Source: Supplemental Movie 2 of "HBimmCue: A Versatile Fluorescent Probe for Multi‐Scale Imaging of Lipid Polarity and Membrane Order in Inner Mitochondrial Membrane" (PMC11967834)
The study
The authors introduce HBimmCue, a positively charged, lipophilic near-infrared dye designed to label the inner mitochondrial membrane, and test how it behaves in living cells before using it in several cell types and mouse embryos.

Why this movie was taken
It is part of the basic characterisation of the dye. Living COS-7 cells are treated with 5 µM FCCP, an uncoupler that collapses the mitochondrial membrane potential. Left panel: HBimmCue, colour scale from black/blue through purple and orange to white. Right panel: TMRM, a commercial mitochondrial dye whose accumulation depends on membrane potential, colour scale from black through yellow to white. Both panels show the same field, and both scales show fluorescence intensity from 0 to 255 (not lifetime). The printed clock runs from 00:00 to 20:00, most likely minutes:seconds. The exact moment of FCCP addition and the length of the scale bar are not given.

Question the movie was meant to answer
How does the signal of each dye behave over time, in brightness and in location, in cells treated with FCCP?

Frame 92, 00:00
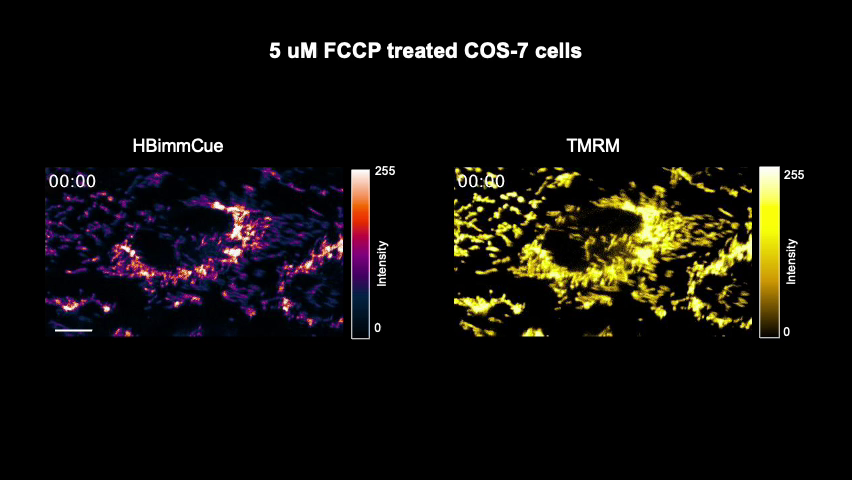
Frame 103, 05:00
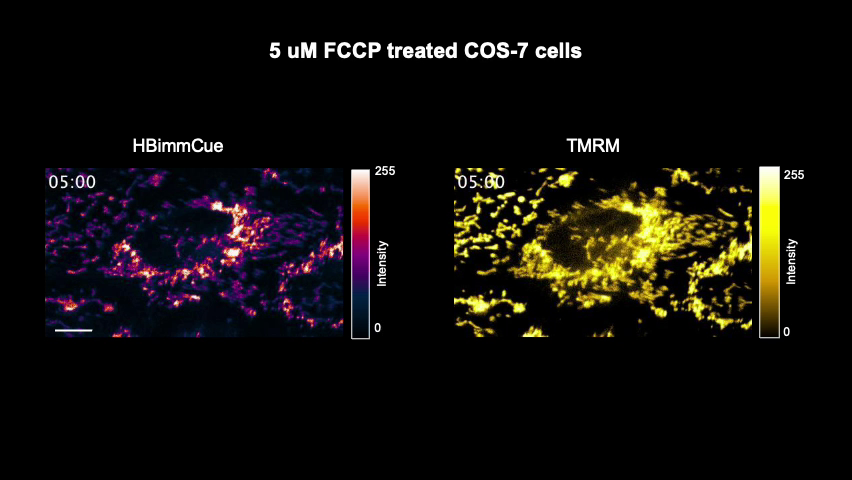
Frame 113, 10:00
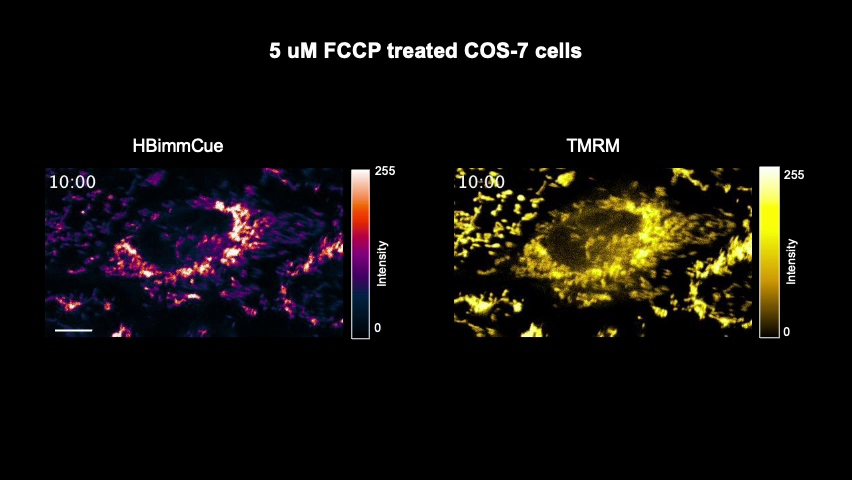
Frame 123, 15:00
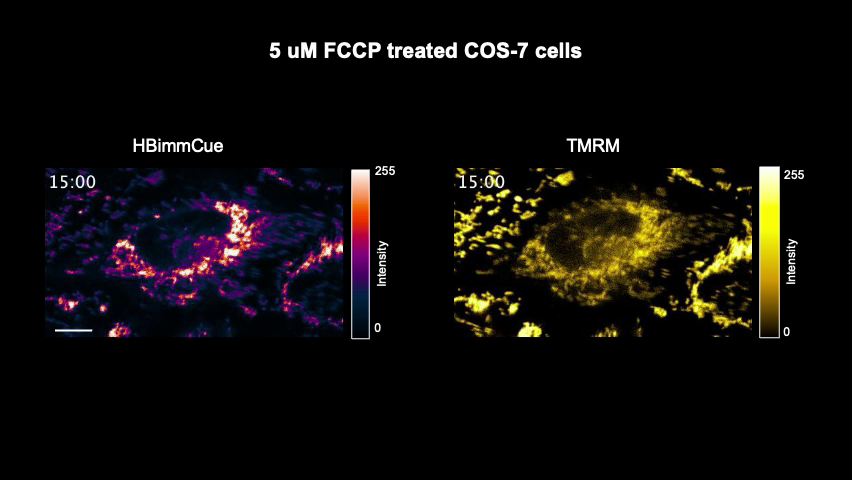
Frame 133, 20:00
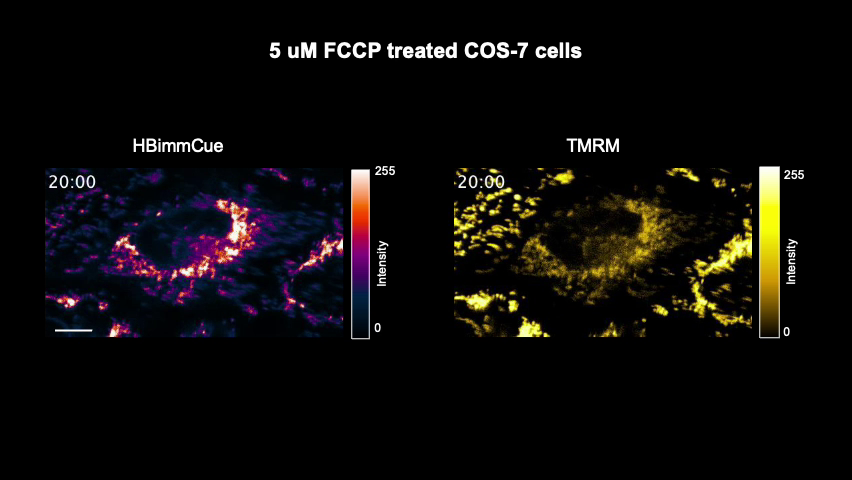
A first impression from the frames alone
One cell discharges while touching neighbours stay TMRM-loaded under the same FCCP and light. Seen: the central cell's mitochondria fall to about a tenth of their starting TMRM with a transient cytosolic haze. The neighbours keep about half to two thirds and never show a haze, and the boundary between responding and non-responding territory is sharp. Known: FCCP is membrane-permeant and should reach adjacent cells similarly, usually acting within minutes. Inference: the cells may have different thresholds (respiratory reserve, reversed ATP synthase, FCCP metabolism or export, dye load), or the event may be a light-triggered collapse of one cell on a sub-threshold FCCP background. High dye load alone is a weak explanation because the right neighbour is also bright in both channels and holds.

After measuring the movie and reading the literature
One cell loses its dye, neighbours keep theirs
In one movie of cells given a drug that should discharge all mitochondria, one central cell lost nearly all of its voltage-dependent dye over 45 minutes while surrounding cells kept most of theirs; why that one cell differed was not tested.

The cause of this event is untested: the movie has no vehicle, light-only or high-dose control, and it is one field. What is seen is one cell.

FCCP should discharge mitochondria in every cell it reaches. TMRM then leaves mitochondria, briefly fills the cell, and leaks out. The movie has ten real time points before it loops. In the central cell, total TMRM is unchanged at 5 min, .28 at 20 and .06 at 45 min, while signal over the nucleus rises from 0.5 to 16.8 at 10 min and then disappears. Release before loss argues against bleaching. Three surrounding territories keep .70-.87 of TMRM on their HBimmCue-positive mitochondria. In small tiles, the TMRM/HBimmCue ratio falls to a median of .03 in the central cell and .70 outside; matched for HBimmCue, .01 versus .66. Drift, saturation and focus do not explain this.

Three measurements limit the first reading. The missing haze in neighbours means little in thin regions, since the central cell's own protrusion empties without visible haze. Retention outside rises with distance from the central cell (rho .38), which a delivery gradient could produce. And 8 of 67 outside tiles empty. Those to the left and top follow the central time course closely, suggesting they lie in thin parts of the same cell; without a membrane marker this is inference.

The leading explanation, at about one half, is a marginal FCCP exposure with cells differing in sensitivity. Serum-containing medium is described, though not specifically for the FCCP step, and intermediate CCCP gives partial, asynchronous responses in HeLa cells. Starting TMRM/HBimmCue ratio does not predict retention, and dye load fails as a graded predictor. Collapse of one stressed or unhealthy cell remains a real rival: without FCCP, MitoTracker Deep Red leaks unequally in three measured cells of Movie S1, although over about ten times more scans. Here haze appears by the second displayed scan at 1% laser.

The paper states that TMRM 'nearly disappeared' after FCCP. That describes the central cell, not this field. So in this movie HBimmCue's insensitivity to potential is tested in one discharged cell. Figure S5, the matching still images, could not be opened in two attempts, so it may show more. Unequal responses to uncouplers are already known; what remains is a single example of full loss beside retention. Replicate fields, a light-only control and a final high FCCP dose would decide it.

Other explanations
1. Spontaneous or light-triggered collapse, or death, of one cell with little role for FCCP (about 0.25). For: without FCCP, MitoTracker Deep Red leaks unequally in 3 of 3 measured cells of Movie S1 (nuclear signal 9->55, 8->41, 9->20). Light on TMRM is a known depolarising stress (PMC4244163; PMC9146742, abstract). Against: haze is present by the second displayed scan, laser 1% in the S5 row, 10 scans versus about 100 in Movie S1 of another dye. Preview scans unknown.
2. Uneven FCCP delivery (about 0.12). For: retention rises with distance from the central cell; addition method not described. Against: neighbours on several sides hold, 45 min allows mixing, and separated mitochondria to the left discharge on the central time course while others nearby hold, so the boundary looks cellular.
3. Cationic dye load enhancing FCCP (about 0.08). For: PMC3633956; the central cell has the highest HBimmCue (brightest 15%: 191 versus 172, 161, 100). Against: HBimmCue-matched tiles still differ .01 versus .66; no relation of retention to load outside (rho .08), and within the central cell higher load goes with MORE retention (rho .59).
4. Starting TMRM/HBimmCue ratio: does not predict retention outside (rho -.15, p=.23) or inside (rho .04). Central and right cells both start at .94.
5. Bleaching, drift, focus, saturation, display scaling (<0.03): checks. They may explain part of the neighbours' modest decline.

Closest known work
Nearest: PMC6694515 (opened). HeLa with titrated CCCP: 2.5 and 5 uM give minor to moderate TMRM loss with small asynchronous single-cell fluctuations, 10 uM complete loss. Left as new: one COS-7 cell discharging fully beside retaining neighbours under 5 uM FCCP, n=1.
PMC6994699 (opened): single-cell TMRM distributions after FCCP in >20,000 fibroblasts per group; FCCP resistance differs between patients and controls. No time course of neighbours in passages read.
PMC12632607 (opened): PINK1 reporter, about 74.6% of U2OS cells respond to CCCP. Downstream reporter, not potential.
PMC3633956 (opened): lipophilic cations enhance FCCP in bilayers, mitochondria and yeast; mechanism lead only.
PMC10627182 (opened): FCCP lowers TMRM and MitoView 633 together in perfused cardiomyocytes; dose dependence, no neighbour split in passages read.
PMC4244163 (opened): light-induced local TMRM flickers in myotubes; regional, not whole-cell.
PMC9146742, PMC6616877: abstracts only.

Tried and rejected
Saturation, drift and focus: rejected as causes. Repeated frames: found and allowed for. Dye load and starting ratio as predictors: failed. Absence of neighbour haze as strong evidence: withdrawn, because the same measurement misses the central cell's own thin protrusion. Distance gradient: found, partly accounted for by outlying mitochondria on the central time course, not fully removed. Late rise in the right nuclear box: accompanied by HBimmCue, no diffuse haze. Searches for neighbour-to-neighbour complete versus absent uncoupler response: no direct match in titles and abstracts.

